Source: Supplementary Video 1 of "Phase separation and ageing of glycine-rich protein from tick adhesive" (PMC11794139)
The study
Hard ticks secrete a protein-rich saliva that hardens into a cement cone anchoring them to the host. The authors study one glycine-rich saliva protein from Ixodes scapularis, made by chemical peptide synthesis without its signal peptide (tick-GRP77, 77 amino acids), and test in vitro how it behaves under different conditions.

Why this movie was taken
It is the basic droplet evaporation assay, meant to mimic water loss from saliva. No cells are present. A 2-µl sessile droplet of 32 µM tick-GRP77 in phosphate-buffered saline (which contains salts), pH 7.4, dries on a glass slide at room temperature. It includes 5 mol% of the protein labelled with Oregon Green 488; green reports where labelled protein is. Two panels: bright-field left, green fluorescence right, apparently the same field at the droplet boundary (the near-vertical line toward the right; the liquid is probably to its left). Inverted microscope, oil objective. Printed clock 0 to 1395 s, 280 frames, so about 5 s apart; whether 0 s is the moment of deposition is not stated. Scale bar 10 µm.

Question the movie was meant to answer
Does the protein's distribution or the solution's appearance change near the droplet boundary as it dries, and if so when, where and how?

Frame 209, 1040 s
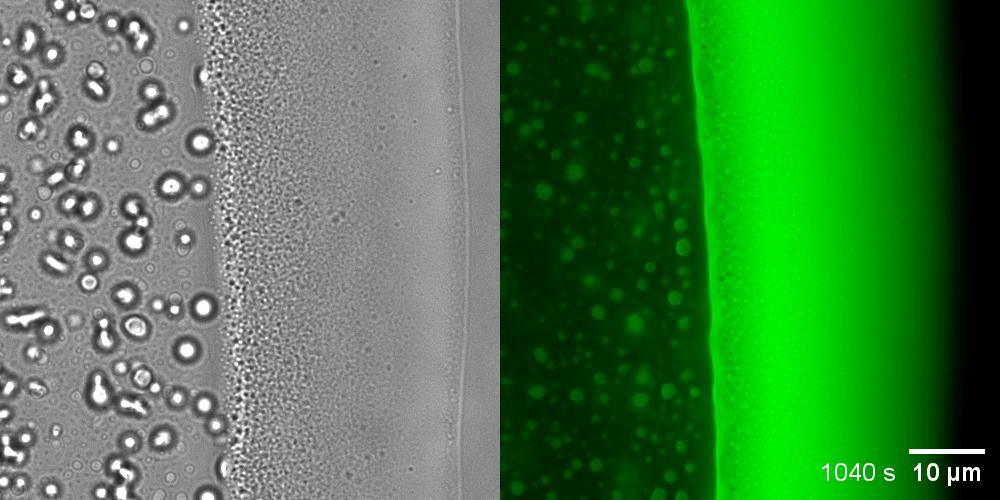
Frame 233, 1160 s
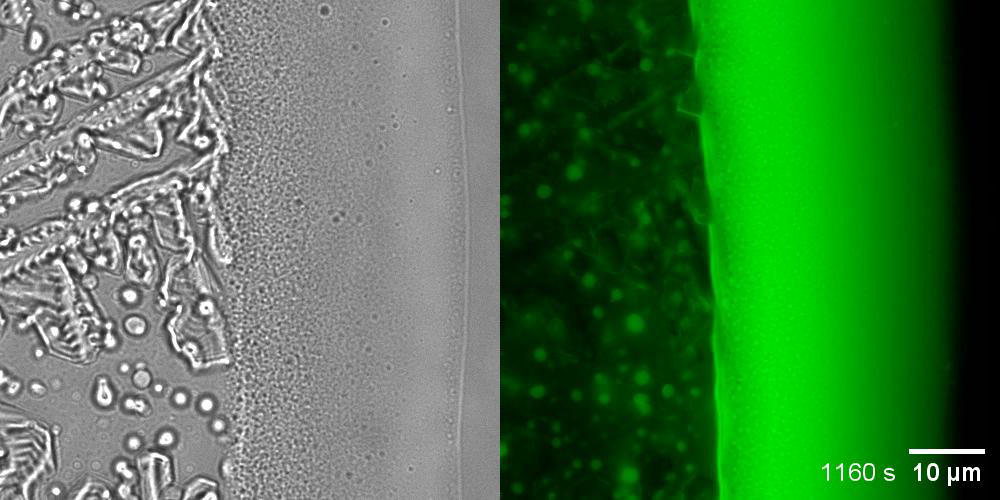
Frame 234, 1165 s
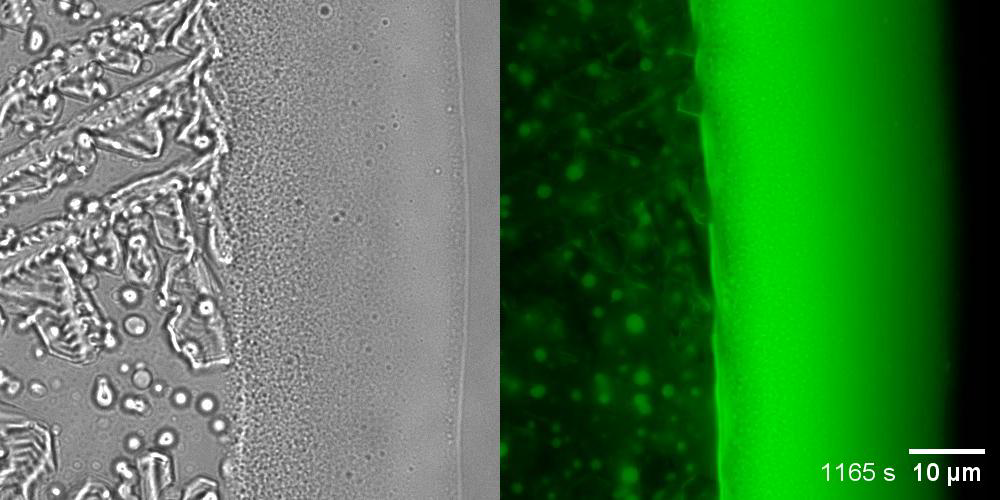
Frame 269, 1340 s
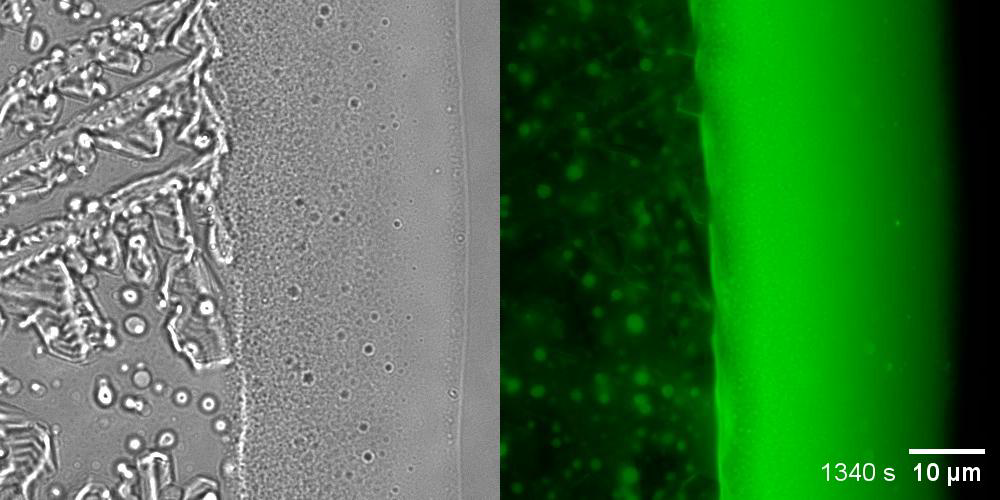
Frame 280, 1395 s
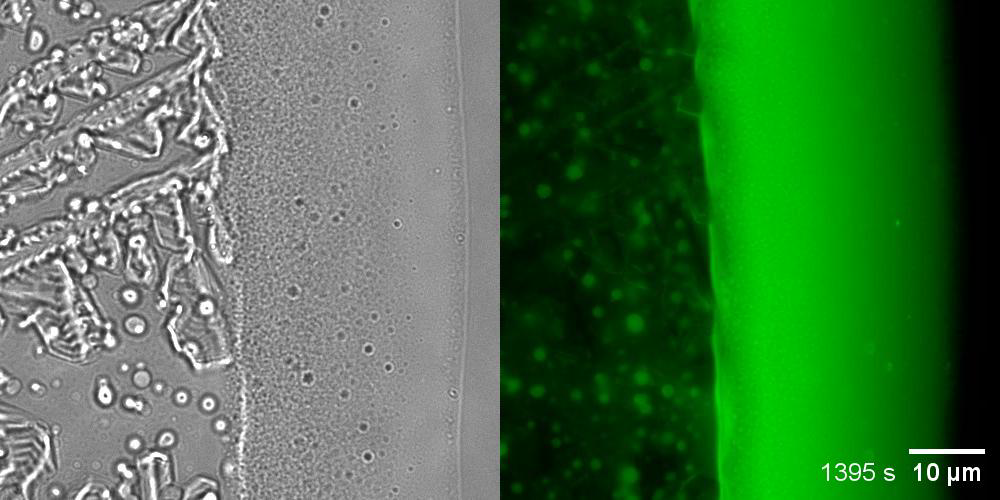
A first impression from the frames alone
Single bodies in the rim switch to strong dark contrast one at a time. Seen: faint specks, some fixed since before demixing, turn strongly dark within 5-10 s each. A few do so around 1120-1130 s, most between 1170 and 1260 s, and one near 1365 s, while neighbours do not change. Independent abrupt switching resembles nucleation in isolated compartments. Inference: trapped supersaturated salt pockets may crystallise individually, or cavities may open as a stiff film loses water under tension. A few switched before the interior crystals, so those crystals cannot be the trigger for all.

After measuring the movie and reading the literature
Trapped specks in drying tick-protein film snap dark
As one droplet of tick saliva protein finishes drying, about twenty to thirty specks roughly a micron wide in its protein-rich rim each turn dark within seconds and stay dark, which could mean that tiny trapped pockets crystallise or empty, though their nature was not tested.

What is missing comes first: the movie holds one droplet and one field, and no polarised light, Raman, other salt or rehydration of these bodies, so the identity of the switching bodies cannot be tested here. No other movie opened reaches this stage.

The observation itself is sound. In the protein-rich rim of the drying droplet, 32 small fixed bodies jump dark by more than 8 grey levels within two frames, 24 of them in one 5-s frame; stricter cuts leave 21 or 10. The change is permanent in 31 of 31 that can be followed. Before the jump, 26 of 32 were already faintly dark; 17 of 32 could be seen before the drop demixed, so the first reader's 'some' is right and 'all' would be wrong. Most dark spots do not switch: 11 of 134 did in the outer rim. Focus, drift and compression do not explain this: registration is steady, events fall on separate frames and no bright-field blocks repeat. The detector is silent shortly before and after the episode.

The bodies also brighten in green in 24 of 29 cases, 20 above the random-point limit, including all 9 nearest the edge. I infer altered light scattering, but local protein change is not excluded.

Timing follows late drying. Five bodies switch just before salt crystals enter this field, and 12 switch at 1170-1175 s, when rim and interior fluorescence drop. That cluster departs from a smooth decay only at the loosest detection cut (p=0.005; 0.06 to 0.35 at stricter cuts), and neighbours do not switch together (p=0.17). Independent switching on a common drying ramp is therefore still allowed.

The paper shows that such rims contain dilute-phase droplets and that bulk salt crystallises on drying. Trapped salty pockets that crystallise or empty are the best account, about 0.7, but I cannot rank those two. Unchanged dark polarity and round outlines lean to a cavity; nearby crystals and one elongated edge body lean to salt. Against pockets, no green deficit was found beforehand. Particles changing index and film collapse over particles remain open.

The figures examined, including all evaporation panels found, do not report the switching. Abrupt salt crystallisation in protein-salt particles, crystals in mucin droplets and cavitation in drying gels are known. What is new is the setting only.

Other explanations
1. Focus or drift (about 2%): registration is stable, most dark spots do not change, and events fall on many different frames.
2. Compression (about 2%): 0% identical 8x8 bright-field blocks between consecutive frames in 7 frames tested; green had 7-22% identical blocks, so green timing is less secure.
3. Solid or gelling protein particles changing index, or local phase separation (about 12%): supported by the lack of a green deficit before and by the green rise in 24 of 29 bodies; against it, protein gathering in one 5-s frame in a stiff film seems unlikely (inference). Altered light scattering would also raise green.
4. Film thinning, surface collapse or dewetting over fixed particles (about 14%): gives abrupt contrast linked to drying; not excluded by anything measured.
5. Independent random nucleation (a timing model, compatible with the phase-change account): not excluded. The shared burst is significant only at the loosest cut and spatial neighbours do not switch together (p=0.17). The first reader's statement that some switched before the interior crystals is true of this field (5 of 32, frames 225-227, first local crystals at 227-228), but crystals outside the field may have been earlier.

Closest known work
Nearest for the substrate: PMC11794139 (source, opened in passages): same rim and trapped dilute droplets; switching is not described. 
Nearest for the event: PMC8794803 (opened in passages): drying salt/protein aerosol particles, where salt efflorescence is abrupt and has a finite probability over a range of humidity; differs in being levitated 20-30 um particles. 
PMC5832737 (opened in passages): drying mucin/NaCl droplets phase separate, then an NaCl crystal forms; whole droplets. 
PMC11210208 (opened in passages): solvent cavitation inside drying silica gels. 
PMC13648271 (opened in passages): salt-driven polymer microphase separation at a drying edge; no such switching in the passages read. 
Seen only as search openings: PMC11145642 (single saline particles), PMC10275875 (vacuoles in DNA droplets that grow and pop through enzymes). 
Left as new: only the setting, i.e. single micron-sized bodies in a drying protein condensate film switching abruptly; the kind of event is known.

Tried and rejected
A shared burst as strong evidence: p=0.005 at the loosest cut, 0.06-0.35 at stricter cuts, so kept only as a hint. Prior contrast predicting switch time: rho=-0.16, p=0.37. Inward travel: rho=0.11, p=0.55. Travel along the edge: rho=0.13, p=0.49. Spatial contagion: p=0.17. The five early events all lie in the upper half; too few for a front. Green deficit before switching: not found. Loose detector (3 grey levels): 733 mostly texture candidates. Five isolated bright steps: one is the elongated edge body, four in the textured inner rim were not pursued. Video 4 as a negative control failed.

